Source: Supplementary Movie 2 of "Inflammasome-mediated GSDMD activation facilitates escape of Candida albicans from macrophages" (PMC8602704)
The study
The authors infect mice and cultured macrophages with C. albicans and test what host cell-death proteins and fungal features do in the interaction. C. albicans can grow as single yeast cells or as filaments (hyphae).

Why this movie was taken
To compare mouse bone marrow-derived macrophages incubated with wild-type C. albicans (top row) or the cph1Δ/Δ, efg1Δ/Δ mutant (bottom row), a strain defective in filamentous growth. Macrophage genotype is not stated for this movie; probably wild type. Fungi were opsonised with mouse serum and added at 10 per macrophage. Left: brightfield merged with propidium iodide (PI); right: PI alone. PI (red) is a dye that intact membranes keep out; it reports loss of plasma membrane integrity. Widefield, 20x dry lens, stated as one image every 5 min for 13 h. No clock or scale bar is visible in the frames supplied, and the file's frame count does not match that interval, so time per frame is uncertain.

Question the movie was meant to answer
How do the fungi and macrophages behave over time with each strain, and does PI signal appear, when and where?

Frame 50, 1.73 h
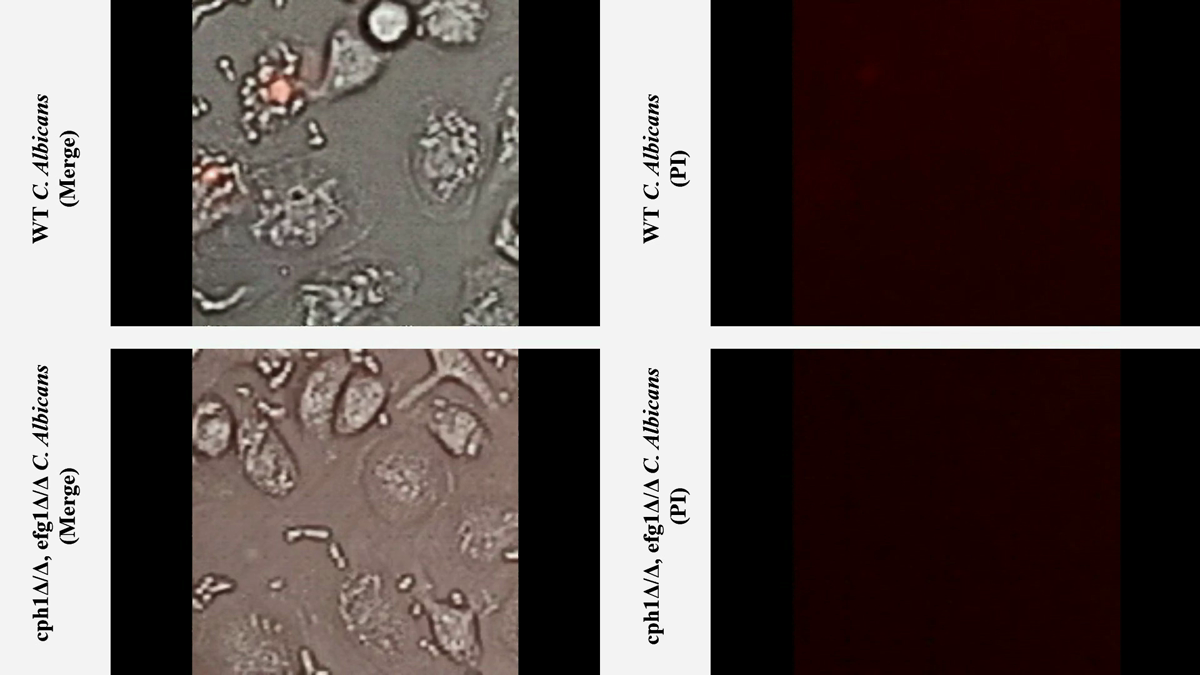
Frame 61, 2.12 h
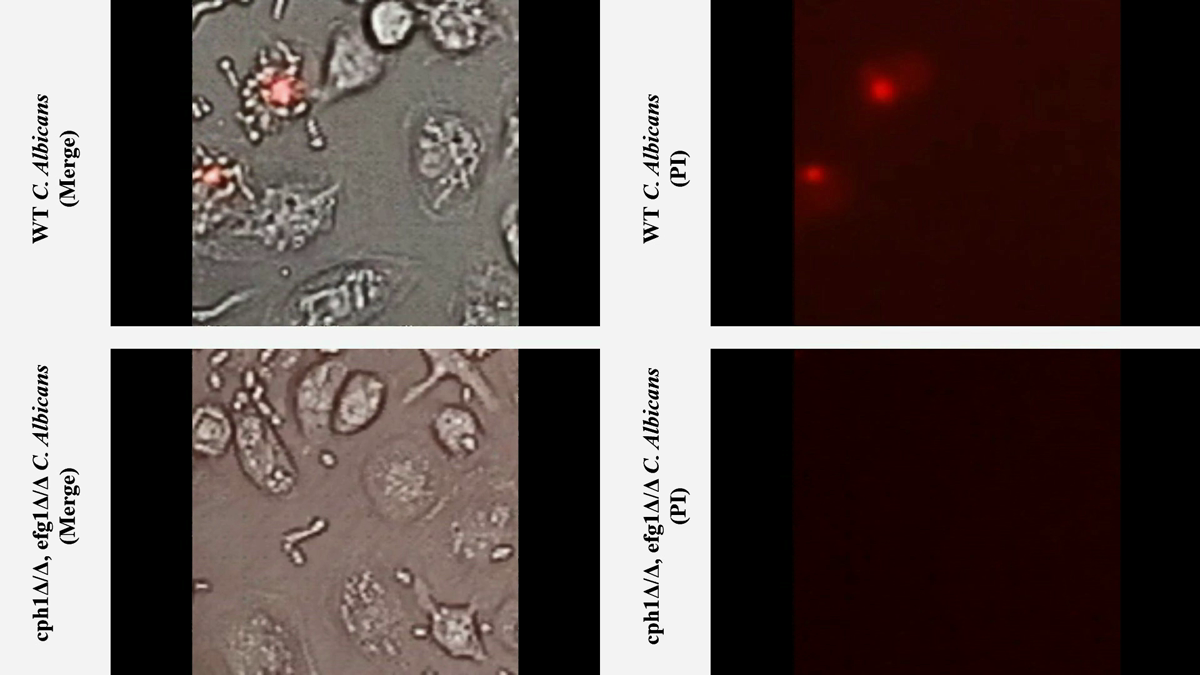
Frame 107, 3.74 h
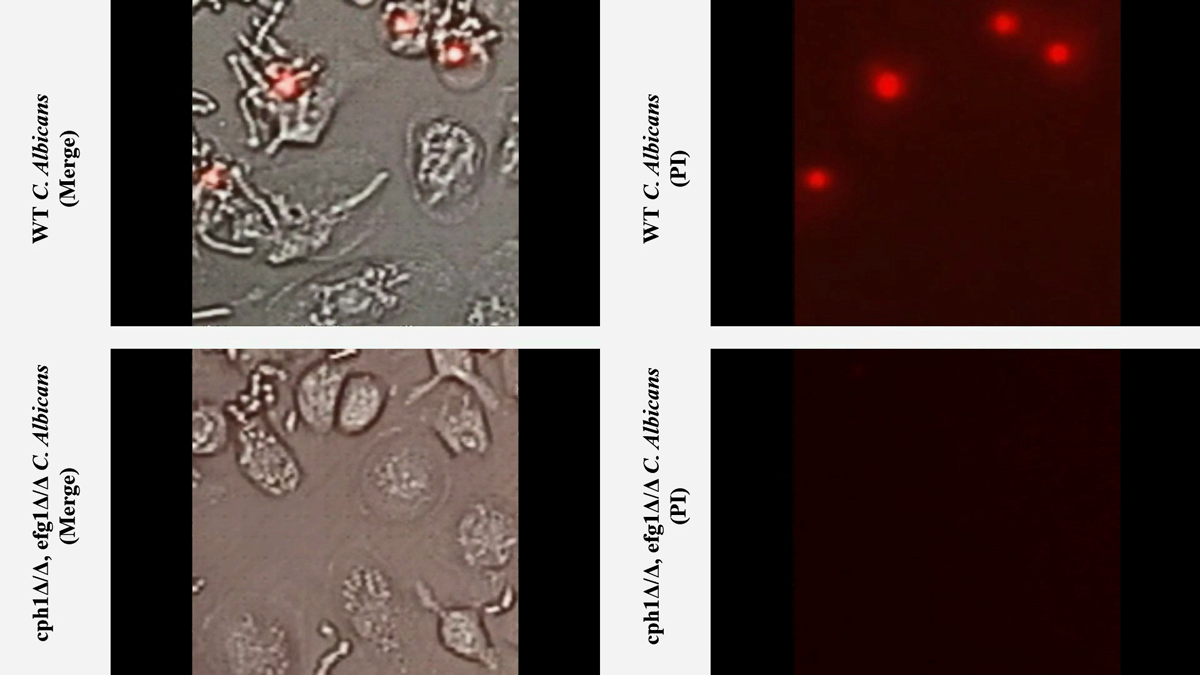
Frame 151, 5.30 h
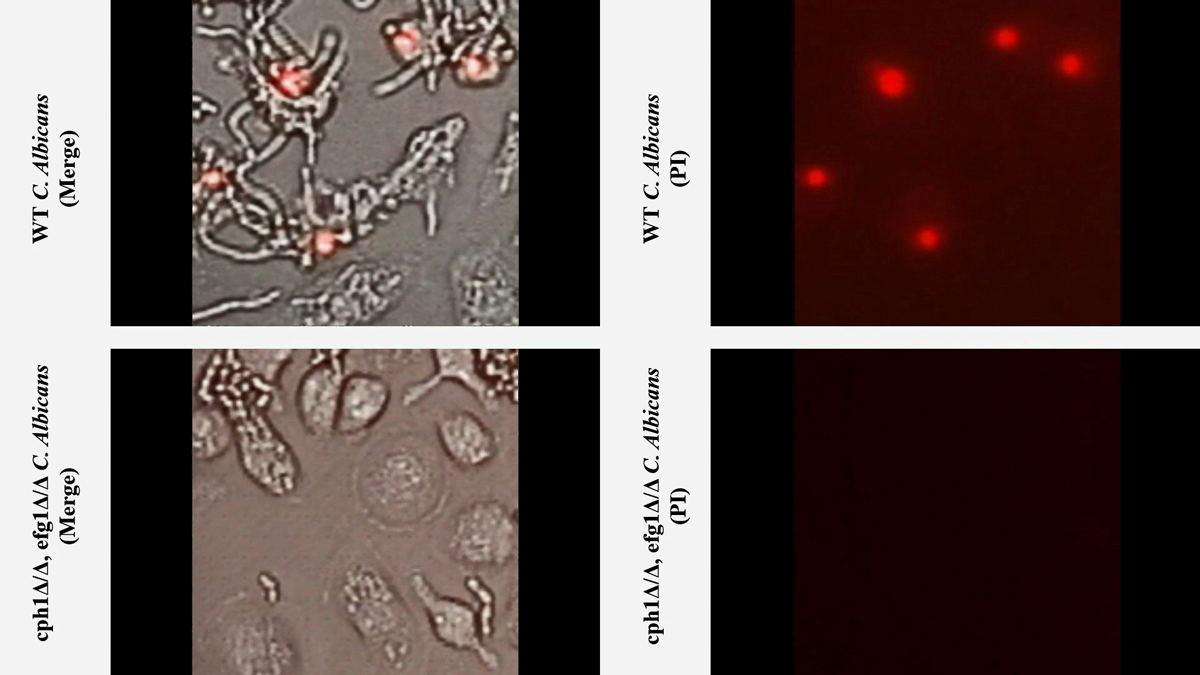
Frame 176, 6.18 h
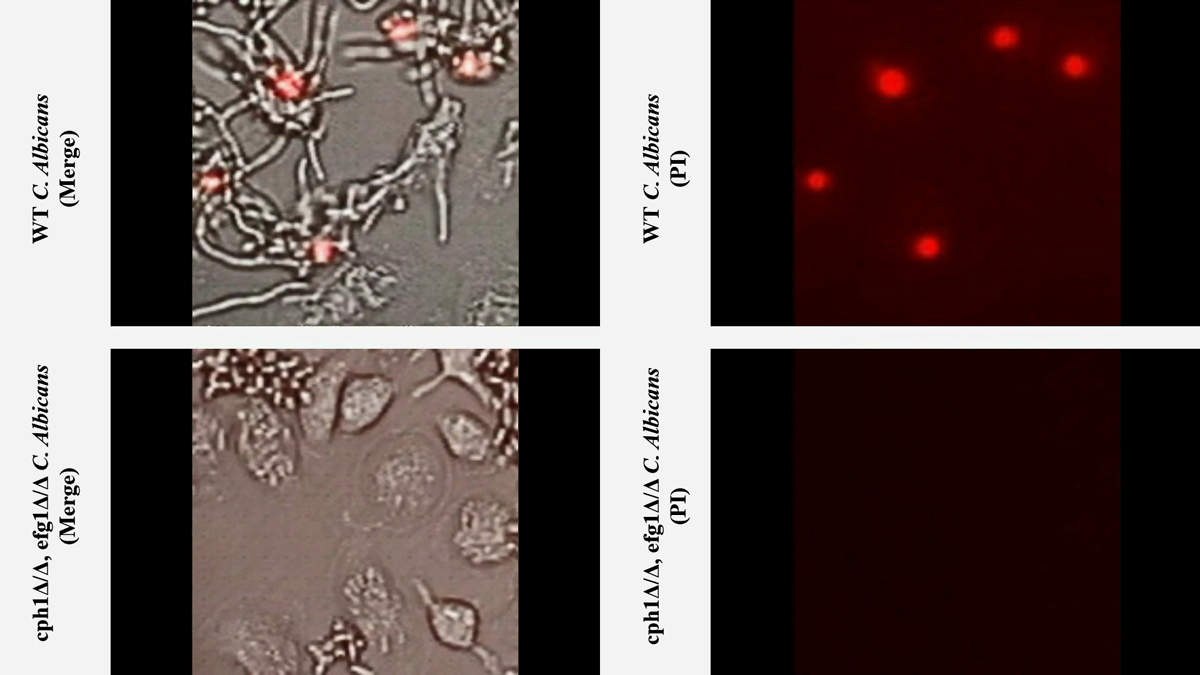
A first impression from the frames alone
Early and late host deaths look different: swelling or one-sided haze early, a compact PI bead without ballooning late. Seen: the first two deaths (about 1.5-1.7 h) show a PI spot plus a dimmer haze, lying mostly to one side of the upper corpse at 2.12-2.23 h and gone by about 2.6 h. The third (about 2.2 h) keeps a pale rounded bleb for roughly two hours. The fifth (4.8 h) and sixth (8.7-8.8 h) gain a compact PI spot with no visible balloon, in bodies that had already collapsed or been stretched. Known: gasdermin-dependent pyroptosis commonly gives ballooning and early dye entry, whereas tearing, toxin damage or starvation need not. Inference: shape at the moment of dye entry may separate two lysis routes within one field, beyond the difference in timing already noted. Seven cells are few, and dense hyphae could hide late blebs.

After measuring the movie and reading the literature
Dye haze marks macrophage deaths early and late
In one small movie the first macrophages killed by Candida seemed to leak a dye-stained haze while later ones did not, but in three other movies the haze appeared in 118 of 199 deaths, no more often early than late, and also in cells lacking gasdermin D.

No blind brightfield bleb count was made and the raw images are not available, so what follows tests dye haze, not ballooning as such.

A macrophage that loses membrane integrity lets propidium iodide in. A bright nucleus is expected; a dim lobe beside it suggests, but does not prove, dye in leaking cytoplasm or a bleb. The first reader saw lobes at early deaths and bare nuclear spots at late ones and suggested two lysis routes.

The single-cell descriptions mostly hold. Cell 1 has a one-sided lobe gone within about 20 frames, cell 2 a haze, and cell 3 a pale bleb for about 64 frames. Cells 5 and 6 light up compactly in thinned bodies. The grouping is weaker. A clear balloon appears in 1 of 4 early and 0 of 3 late deaths. Haze rings do favour the early cells, but much of that difference persists long after dye entry, and the transient part overlaps. The panels are out of step and frames run backwards, so kinetics cannot be read.

The paper's other movies give more deaths. In Movies 1, 4 and 5, I compared the ring around each nucleus just after onset with the same ring later. A transient appeared in 118 of 199 isolated deaths, against about 5 of 196 late-window controls. Onset time did not predict it (rho 0.09 and -0.06, both p > 0.2), and in 5 of 6 panels the later half showed it more often. Absolute haze rose with time in one panel and tended to fall in two others. Among strong cases picked from Movie 1, a wild-type death at 6.3 h has a PI-filled bleb, and gasdermin D-null macrophages show blebs and, at 8.3 h, whole-body dye filling. Haze is thus neither confined to early deaths nor strictly dependent on gasdermin D here.

One weak trend remains: about 87 of 130 control deaths against 31 of 69 in Gsdmd-/-, Casp1/11-/- and KCl panels showed haze (stratified p 0.036). It is post hoc, with one field per condition, and no unmatched single-movie test is significant.

The source paper counts PI-positive cells; Figs. 3 and 4, which I opened, do not plot shape. Its Discussion already proposes early pyroptotic and later pyroptosis-independent escape. The nearest opened work, PMC4888881, separates routes with inflammasome specks and a death dye, and finds speck-negative deaths within 9 h.

Verdict: real haze and bleb in individual cells; no early/late haze classes in 199 deaths; cause untested; no support for shape as a readout of lysis route.

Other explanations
1. Two lysis routes separated by time and shape, the first reader's idea (about 5%). For: cells 1-3 against 5-6, and the ring values above. Against: no time dependence in 199 deaths; haze and blebs in gasdermin-null and late cells.

2. Gasdermin, caspase-1/11 or potassium efflux make haze more frequent, whatever the time of death (about 15%). For: about 87 of 130 control deaths against 31 of 69 in blocked panels (63% vs 43% Gsdmd, 77% vs 47% Casp1/11, 60% vs 45% KCl); stratified permutation p 0.036, pooled rank test p 0.023. Against: post hoc; one field per condition, so cells are not independent replicates; all 6 unmatched comparisons have p 0.15-0.42; 1 of 6 time-matched ones has p below 0.05 (Movie 4, 0.012, uncorrected); death density and display scaling differ. In 2 blocked panels (Casp1/11, KCl) the control rate is itself 10-12% (2 of 17, 2 of 21).

3. Late blebs in the main movie hidden by hyphae, defocus or display (about 40% as a contributor; not tested directly). For: dense hyphae after about 8 h, near-saturated cores, rising background. Against: late haze is visible in Movie 1 despite hyphae.

4. The haze of cell 1 is a neighbouring cell or scattered light (about 10%). Against: the pink patch fills the gap beside cell 1 and fades while the core stays bright.

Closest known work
PMC4888881 (nearest; opened in passages): single-cell live imaging of ASC specks with DRAQ7 in Candida-infected macrophages. Same question, with a real route marker: some macrophages die without a speck within 9 h, so time alone does not assign the route; it also describes two phases of killing. Differs: no use of haze or bleb shape in the passages read.

PMC6189146 (opened in passages): states the two-stage model (early pyroptosis, then piercing and glucose competition), names swelling as a pyroptosis feature, and reports candidalysin lysis independent of the inflammasome. No shape comparison in the passages read.

PMC8602704 (source, opened in passages): same movie, same early/late idea; no shape classes.

Search results only, not opened: PMC4072798, PMC7433900 (Candida and inflammasome); PMC8547626, PMC10987646 (membrane rupture as an active step shared by several lytic deaths).

What is left as new: only the negative count that PI haze does not track time of death in these movies, and a weak trend with blocked pyroptosis.

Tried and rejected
- PI rise time per cell: rejected, because frames repeat and run backwards and the panels are out of step.
- A fixed-window trace gave false early onsets for cells 3, 4 and 7 through neighbours in the window; replaced by linked spot tracks.
- Onset time against haze in six panels: no relation for the transient measures; absolute haze gave one significant rise with time (Movie 1 wild type, rho 0.40, p 0.005).
- Late-versus-late control of the haze metric: near zero.
- Movie 3 viewed, not measured: too few deaths; haze visible at wild-type deaths near frames 106, 131 and 171 and around a Gsdmd-/- death at frame 71.
- Blind brightfield bleb scoring: not done.

